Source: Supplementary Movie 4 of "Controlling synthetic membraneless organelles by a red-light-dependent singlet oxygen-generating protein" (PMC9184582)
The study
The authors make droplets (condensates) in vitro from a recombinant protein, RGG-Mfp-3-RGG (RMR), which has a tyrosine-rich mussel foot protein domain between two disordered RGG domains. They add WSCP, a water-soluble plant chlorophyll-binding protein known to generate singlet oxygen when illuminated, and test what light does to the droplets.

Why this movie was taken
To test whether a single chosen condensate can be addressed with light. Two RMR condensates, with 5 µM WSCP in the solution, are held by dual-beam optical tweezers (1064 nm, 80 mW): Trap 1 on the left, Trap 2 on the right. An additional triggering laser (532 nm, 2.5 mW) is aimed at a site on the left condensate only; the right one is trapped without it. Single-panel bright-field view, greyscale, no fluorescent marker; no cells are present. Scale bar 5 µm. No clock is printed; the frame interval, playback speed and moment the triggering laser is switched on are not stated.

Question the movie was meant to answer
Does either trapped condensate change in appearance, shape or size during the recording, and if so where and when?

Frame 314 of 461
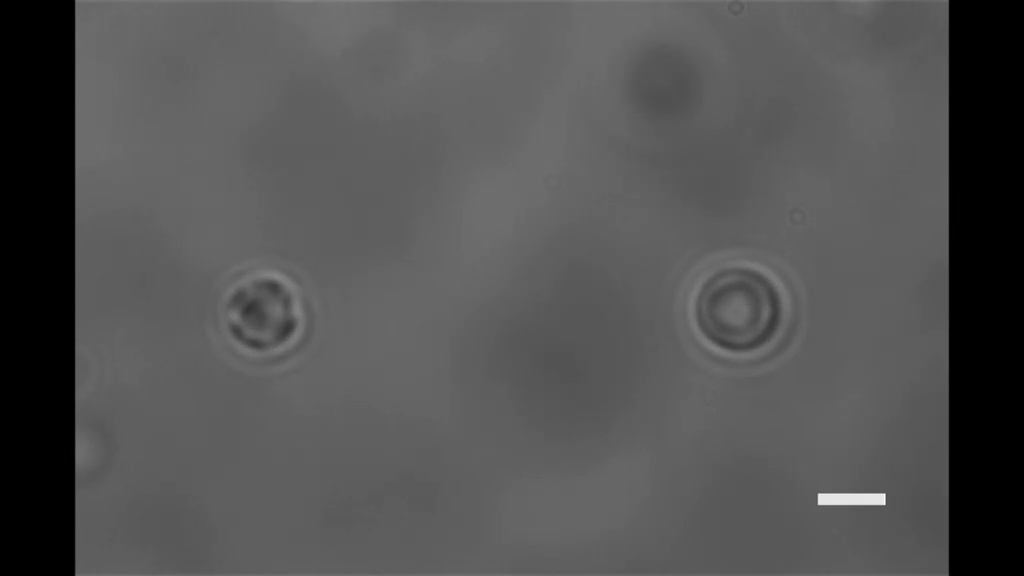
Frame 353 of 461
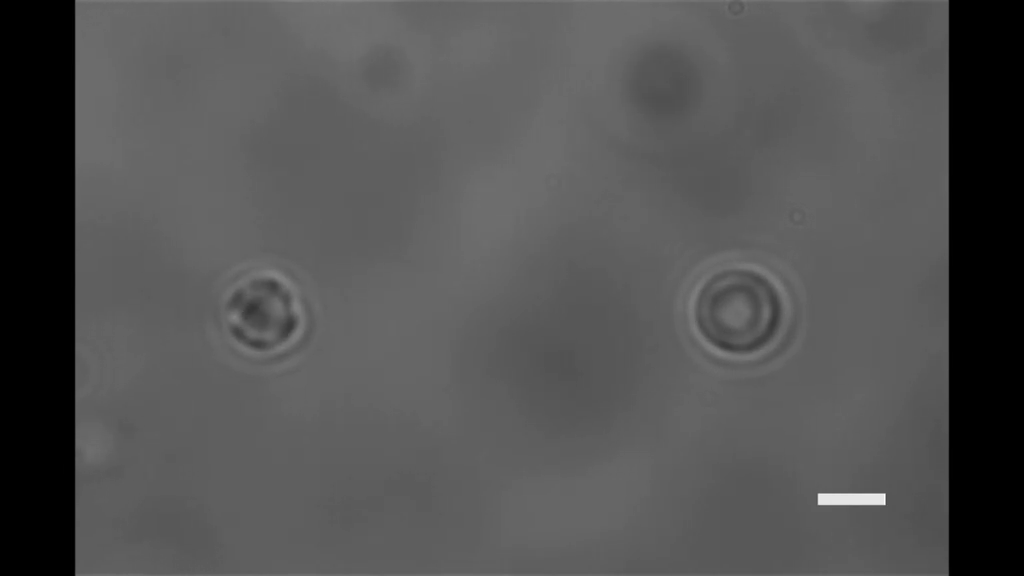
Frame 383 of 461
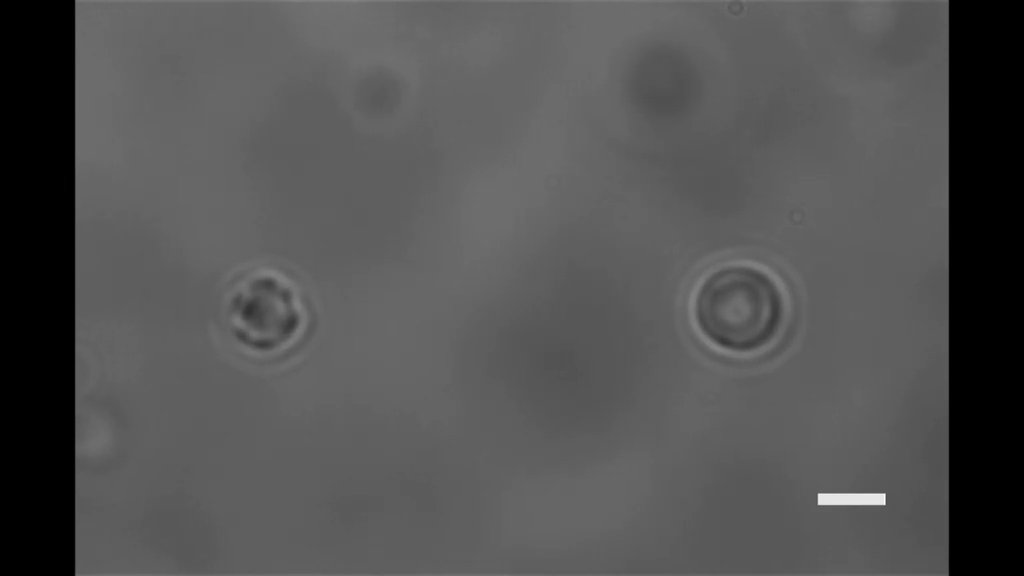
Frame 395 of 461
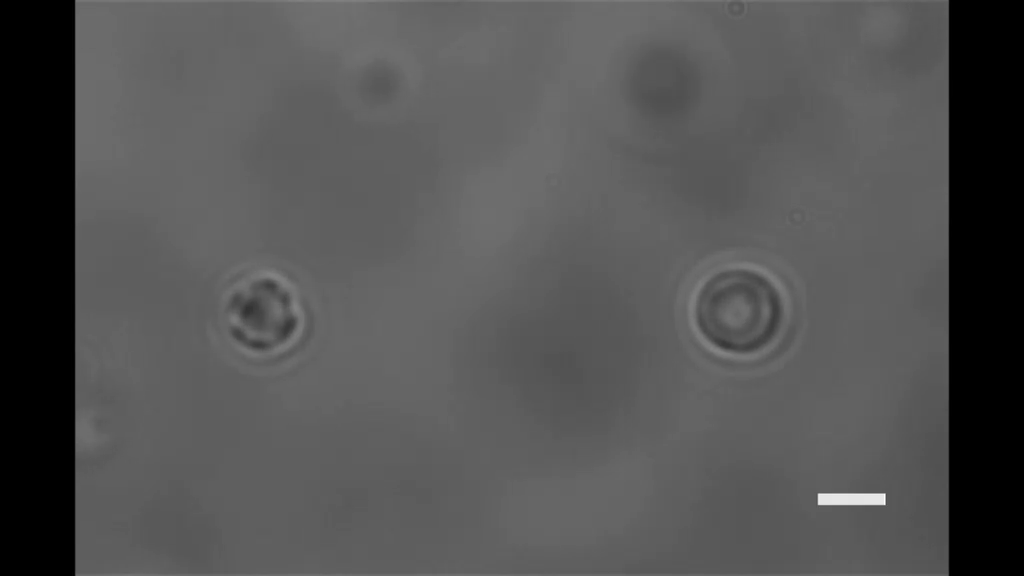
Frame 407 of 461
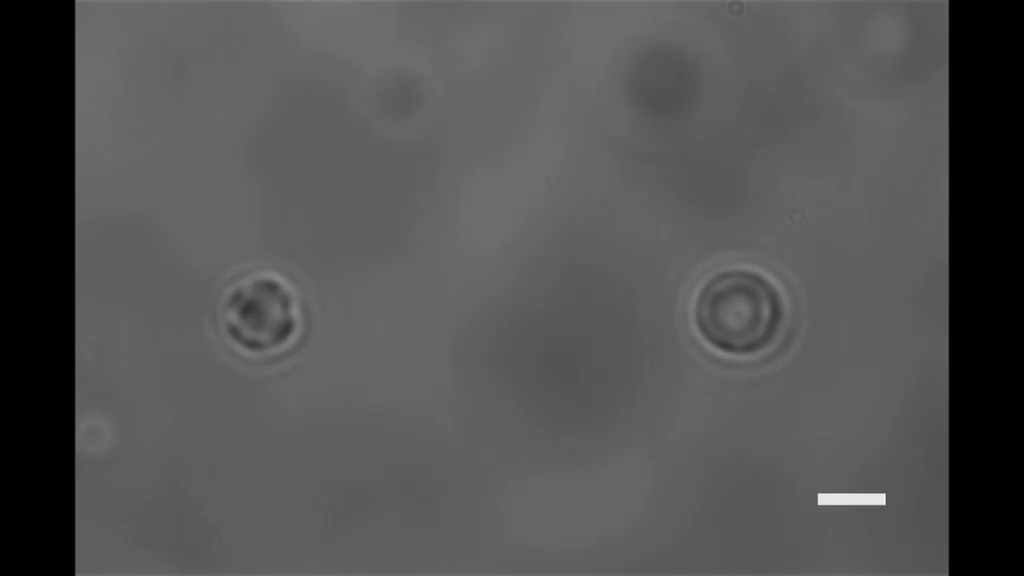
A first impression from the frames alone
The untargeted control slowly develops its own defects late in the recording. Seen (notes): a rim knot is faint near frame 310 and clear by about 350; a kinked inner ring, patchy centre and flattened outer flank follow. They persist through jostling and through a brief focus shift at frames 452–456. The sheets show the right droplet's rings less even at the end than at frame 1. Inference: a slow, low-dose version of the target's response, driven by stray 532 nm or lamp light on its own WSCP. Long-lived oxidation products diffusing from the target, trap heating, ageing or an adhering small condensate are alternatives. It matters because it limits how selective the addressing is.

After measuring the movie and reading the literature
The "untouched" control droplet also becomes dented
In one recording meant to show a laser hardening one protein droplet and sparing its neighbour, the neighbour slowly changes too, ending with an uneven, dented-looking edge, although the paper says it stayed intact.

What the recording cannot show comes first. There is no 5 uM droplet held with the trigger off, no stray-light measurement, no z-stack and no test of solidity. The cause of the change described here is therefore untested.

What is seen concerns one droplet. The paper says the untargeted condensate, Trap 2, "remained intact throughout the experiment". In the 5 uM movie it does not look the same at the end. Its smooth rings become uneven: a dark knot at the bottom of the rim builds from about frame 160 and is obvious by 340-380, the inner ring kinks, and the right flank flattens. Fine-scale asymmetry leaves its baseline for good at frame 293 and nearly doubles. A brief refocus at frames 452-455 alters ring contrast, but the knot and flank stay. The first reader's observation stands.

The rings also move inward from frame 1, by 4.5% in diameter. I do not claim this is shrinkage: in Movie 5 focus alone moved the apparent edge by about 7 pixels, and simple scaling of the starting pattern does not fully reproduce the later one.

Of two filmed Trap 2 droplets, one clearly changes. The other, at 1 uM WSCP, is stable for about 300 frames; particles then stick to it and its focus changes. It looks round at the end, but its asymmetry steps up by about a quarter late on, so it is not a perfect negative.

My best guess, at about 45%, is slow low-dose photo-hardening. A freely illuminated droplet at 5 mW/cm2 passes through a similar flat-sided, dark-barred form, lower WSCP slows the transition, and a very small stray fraction of the focused beam could match that dose (inference). The main rivals are axial drift or rotation, and effects of the trapping beam. A sticking particle is less likely, since in Movie 5 sticking is abrupt and bright. Diffusing oxidants are unlikely, although the side-of-droplet evidence is weak once centring is allowed for.

Figure 5c stops at 15 s, roughly frames 230-300 by eye, before the knot is plain. Supplementary Fig. 12 shows a round Trap 2. A spidroin laser-gelation study reports unaffected neighbours. The chemistry is the paper's own; what remains new is that one of its control droplets changes, which narrows the selectivity claim. The decisive experiment is the missing trigger-off control, with refocusing.

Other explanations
(a) Focus or axial drift, or slow rotation of an already uneven droplet: about 22%. For: focus can move the apparent edge by 7 px; the profile changes form; the droplet moves 3.6 px right; no z-stack. Against: stable background, and knot and flank persist through frames 452-455. It explains the ring contraction better than the knot.
(b) Trap-linked effects at 1064 nm (heating, WSCP excitation, ageing): about 18%. For: trap always on; change already under way at frame 1. Against: no early contraction in the Movie 5 droplet, trapped under the same setup, but with five-fold less WSCP.
(c) Adhering small condensate: about 9%. Positive control, Movie 5: sticking raises the surrounding residual from ~2-4 to 35-45 grey levels and leaves a sharp bright notch. Here it only creeps from 1.8 to 7.3 (33 in one tracker-failure frame). Arrival along z not excluded.
(d) Oxidants diffusing from Trap 1: about 6%. Against: ring movement precedes visible Trap 1 damage (~frame 15) and is not greatest on the facing side; singlet oxygen lives microseconds (established knowledge), far too short for ~35 um. The timing argument weakens if the early movement is focus.

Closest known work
PMC9184582 (source; passages and figures opened): nearest. Same droplets and same light-driven hardening, including at low bulk light and with WSCP dose dependence; differs in saying Trap 2 stays intact. What is left as new is only that one Trap 2 droplet visibly changes late in the authors' own movie. PMC11258780 (passages opened): laser gelation of single spidroin condensates at 405 nm; neighbouring droplets keep fusing and do not change in fluorescence, the opposite result in another system. PMC5700206 (abstract opening only, not opened): 1064 nm trap heating, ~1 to 4 C per 100 mW; bears on rival (b). PMC13183982 (abstract opening only): UV dimerization alters condensate mechanics. Six searches showed no report of change in an untargeted trapped droplet.

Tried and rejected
Two centre-fitting attempts failed (wrong start; unstable criterion); results use the re-fit. Trap 1 radius rejected: tracker unreliable. My first draft's claim of true shrinkage was withdrawn to "rings move inward" after the profile test (edge moves ~7 px with focus in Movie 5; residual 2.2-2.8 against 0.4). "Absent at 1 uM" was narrowed to "not in the first ~300 clean frames", because Movie 5 asymmetry steps up late. "Contraction weakest on the target side" was downgraded after removing the centre term. Rejected as sole causes: stage or camera drift, contrast scaling, vertical jostling.

